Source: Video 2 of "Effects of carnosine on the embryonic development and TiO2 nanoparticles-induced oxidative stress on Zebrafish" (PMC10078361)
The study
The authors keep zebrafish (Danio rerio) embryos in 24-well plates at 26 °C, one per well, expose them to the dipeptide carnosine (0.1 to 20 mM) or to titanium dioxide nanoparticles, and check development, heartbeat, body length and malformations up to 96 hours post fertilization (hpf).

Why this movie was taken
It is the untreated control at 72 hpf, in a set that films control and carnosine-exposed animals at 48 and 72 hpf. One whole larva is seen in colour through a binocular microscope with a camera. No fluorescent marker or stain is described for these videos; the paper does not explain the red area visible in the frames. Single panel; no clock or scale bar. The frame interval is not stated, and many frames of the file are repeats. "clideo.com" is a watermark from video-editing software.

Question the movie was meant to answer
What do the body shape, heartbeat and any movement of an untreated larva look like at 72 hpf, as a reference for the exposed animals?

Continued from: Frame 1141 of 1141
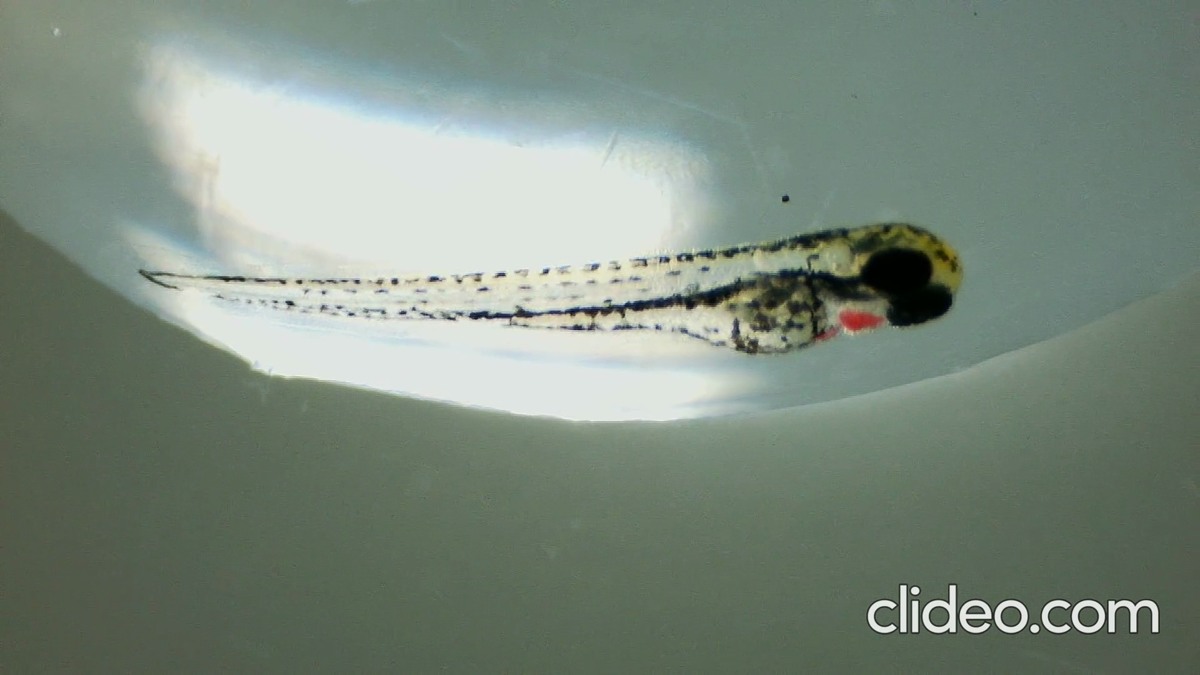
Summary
An untreated zebrafish larva rests on its remaining yolk while part of its heart beats steadily. At this age, the atrium normally receives venous blood crossing the yolk, the ventricle ejects it toward the gill arches and aorta, and spinal circuits drive brief swimming bouts.

From frame 1 to frame 1141, the larva keeps a straight axis, a rounded yolk with its extension, ordered melanophore stripes and opaque eyes, without obvious pericardial swelling. The pale tissue between the yolk and the blood-coloured patch, probably the atrium, jerks once every 8 file frames (mean 8.04, standard deviation 0.25), about 140 times with no missed beat; frames 201, 209, 217 and 225 show it well. The patch itself does not pulse, and it neither drains nor swells. No frame shows a trunk bend or tail stroke. Brief whole-body shaking with blur (about frames 29–45, 110–116, 133–145 and 1129–1141) fits a disturbance of the dish or water. One small step occurs near frame 875, and the tail and trunk settle slowly from about frame 955, by roughly two tenths of one percent of body length.

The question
The movie answers most of the question. Body shape is clear: frames 1, 40, 145, 814 and 1141 show the same straight, hatched larva with remaining yolk, regular pigment and no obvious edema or malformation. Heartbeat is answered in rhythm: it is regular throughout. The rate in beats per minute is not available, because the frame interval is not stated. Movement is answered only for rest: no swimming bout occurs, and undisturbed stillness does not measure swimming ability. One feature limits this animal as a healthy reference: the strongly coloured patch in the heart region takes no visible part in the beat.

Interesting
1. The blood-coloured patch stays still while tissue just behind it beats. In the larva filmed at 72 hpf in 0.1 mM carnosine, the blood-tinted heart is paler and itself pulses. Blood standing in a barely contracting ventricle, or pooled beside the heart, is likely (moderate confidence); a heart-muscle reporter is less likely, because labelled muscle should move with the beat. Faint motion could also be lost to video compression. Close-up high-speed imaging of both chambers, tracking of red cells in the trunk vessels and o-dianisidine staining would separate these.

2. Counted in file frames, this control's beat (one per 8.0) is slower than that of the larvae in 0.1, 10 and 20 mM carnosine at 72 hpf (one per 5.5 to 5.6). This is one animal per group and assumes that all files share one frame rate, so confidence is low. Timed recordings at a measured temperature with several animals per dose would test it; temperature alone can change heart rate in larvae of this age (PMC13262856).

3. The melanophores remain spread under bright illumination, with only brief losses of crispness from blur (frames 31–35, 139 and 1135–1141). In other work, light disperses pigment at 2 days, whereas larvae of 3 days and older gather it after a delay, unless ultraviolet is present (PMC3906139). This larva, kept at 26 °C, may still be close to that switch, or the exposure was too short. Timed transfers between dark and light, with and without ultraviolet, would help.

